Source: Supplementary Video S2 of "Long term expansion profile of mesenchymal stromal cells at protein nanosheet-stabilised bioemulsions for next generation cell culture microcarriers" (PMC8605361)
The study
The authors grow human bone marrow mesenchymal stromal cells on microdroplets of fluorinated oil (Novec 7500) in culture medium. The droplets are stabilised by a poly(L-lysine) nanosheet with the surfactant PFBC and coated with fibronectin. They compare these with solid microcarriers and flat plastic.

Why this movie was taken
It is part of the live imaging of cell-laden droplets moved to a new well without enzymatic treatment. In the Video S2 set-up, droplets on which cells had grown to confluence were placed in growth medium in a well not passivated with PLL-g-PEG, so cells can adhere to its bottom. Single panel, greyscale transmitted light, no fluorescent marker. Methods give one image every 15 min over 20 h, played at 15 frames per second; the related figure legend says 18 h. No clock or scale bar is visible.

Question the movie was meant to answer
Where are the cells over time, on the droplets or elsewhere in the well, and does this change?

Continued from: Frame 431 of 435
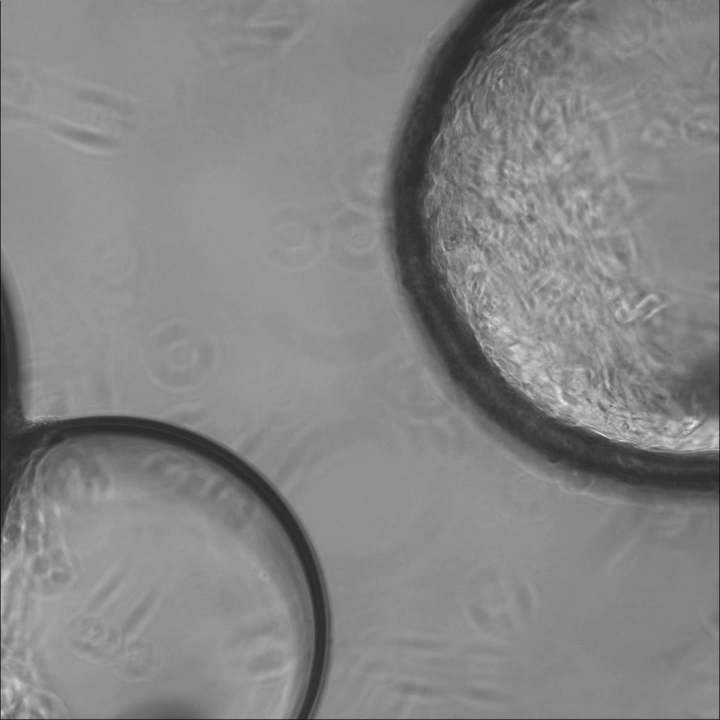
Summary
Mesenchymal stromal cells need a surface that resists actomyosin pulling. Here the protein nanosheet probably lets a liquid droplet serve as one. The file holds 87 distinct images, each shown for five frames. At one image every 15 min they span about 21.5 h, close to the stated 20 h; the times below use that interval and would be about a sixth shorter if the run lasted 18 h.

Initially, recognisable cells are on droplets. By frame 76 (about 3.75 h), rounded cells have become pairs and respread, consistent with division on the interface. The large droplet's sheet moves as a unit to frame 111 (5.5 h), then reverses and covers much of the bared interface again by frame 221 (11 h). Likely cells appear on the well from about frames 116–131 (5.75–6.5 h). One of these leaves the large droplet, reaches the lower droplet by frame 166 (8.25 h) and probably passes beneath it. Emigration from the large droplet becomes convincing by frame 276 (13.75 h), and a further group follows by frame 316 (15.75 h). Meanwhile the lower droplet's sheet retracts toward its neighbour, and that droplet lurches between frames 396 and 401 (20 h). By frame 431 (21.5 h), elongated cells are scattered across the well and beneath that droplet, while the large droplet stays densely covered.

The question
The movie answers this partly. Cell location changes: recognisable cells are on droplets in frame 1, probable cells lie outside them by frame 131, and separate, shape-changing bodies are spread across the well in frames 316 and 431. Diverging paths favour crawling over drift. Transfer is incomplete, because the large droplet remains densely covered at frame 431. The lower droplet's visible surface is largely bare by then, but retraction and rolling could hide cells rather than remove them. Some round bodies on the well stay fixed for hours and should not be counted as settled cells.

Adhesion to the bottom is inferred from defocused shapes, and underside cells cannot be counted. Colonisation fits the unpassivated Video S2 set-up. In the companion movie, sparsely covered droplets fill with cells, as the fresh-droplet set-up predicts, which makes a mix-up less likely. A few cell-like shapes also enter the gap there in its second half, so this pair of movies cannot show that the well coating is the cause.

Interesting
1. The lower droplet's sheet withdraws toward the droplet contact (frames 136–431), while the large droplet's bare patch partly closes (frames 126–221). Cell tension may overcome some anchors, drag the nanosheet or tear it: elsewhere, gaps in dense mesenchymal cultures were associated with fractures in low-molecular-weight poly(L-lysine) nanosheets [PMC11468436]. Retraction is fairly certain; its cause is not, since rolling contributes. A change of microscope focus is an unlikely cause of the late lurch, because the large droplet stays sharp. Labelled fibronectin and poly(L-lysine), with and without blebbistatin, would show whether matrix moves with the cells.

2. The large droplet's cells move together along its surface (clearest in frames 76–111) and later reverse (frames 166–221). This could be collective migration, sheet sliding or droplet rotation. I am confident of the shared motion, not its mechanism. Tracking interface-bound beads alongside labelled nuclei in 3D would separate these.

3. Emigrants leave one flank of the large droplet in successive groups, and two apparently pass beneath the lower droplet (frames 126–221 and 316–401). The underside contact may act as a gateway, which could also seed other droplets. I am moderately confident of the exits and of the first passage, less so of the second. Confocal imaging of labelled cells at the well plane, with passivated and unpassivated patches, would test this.

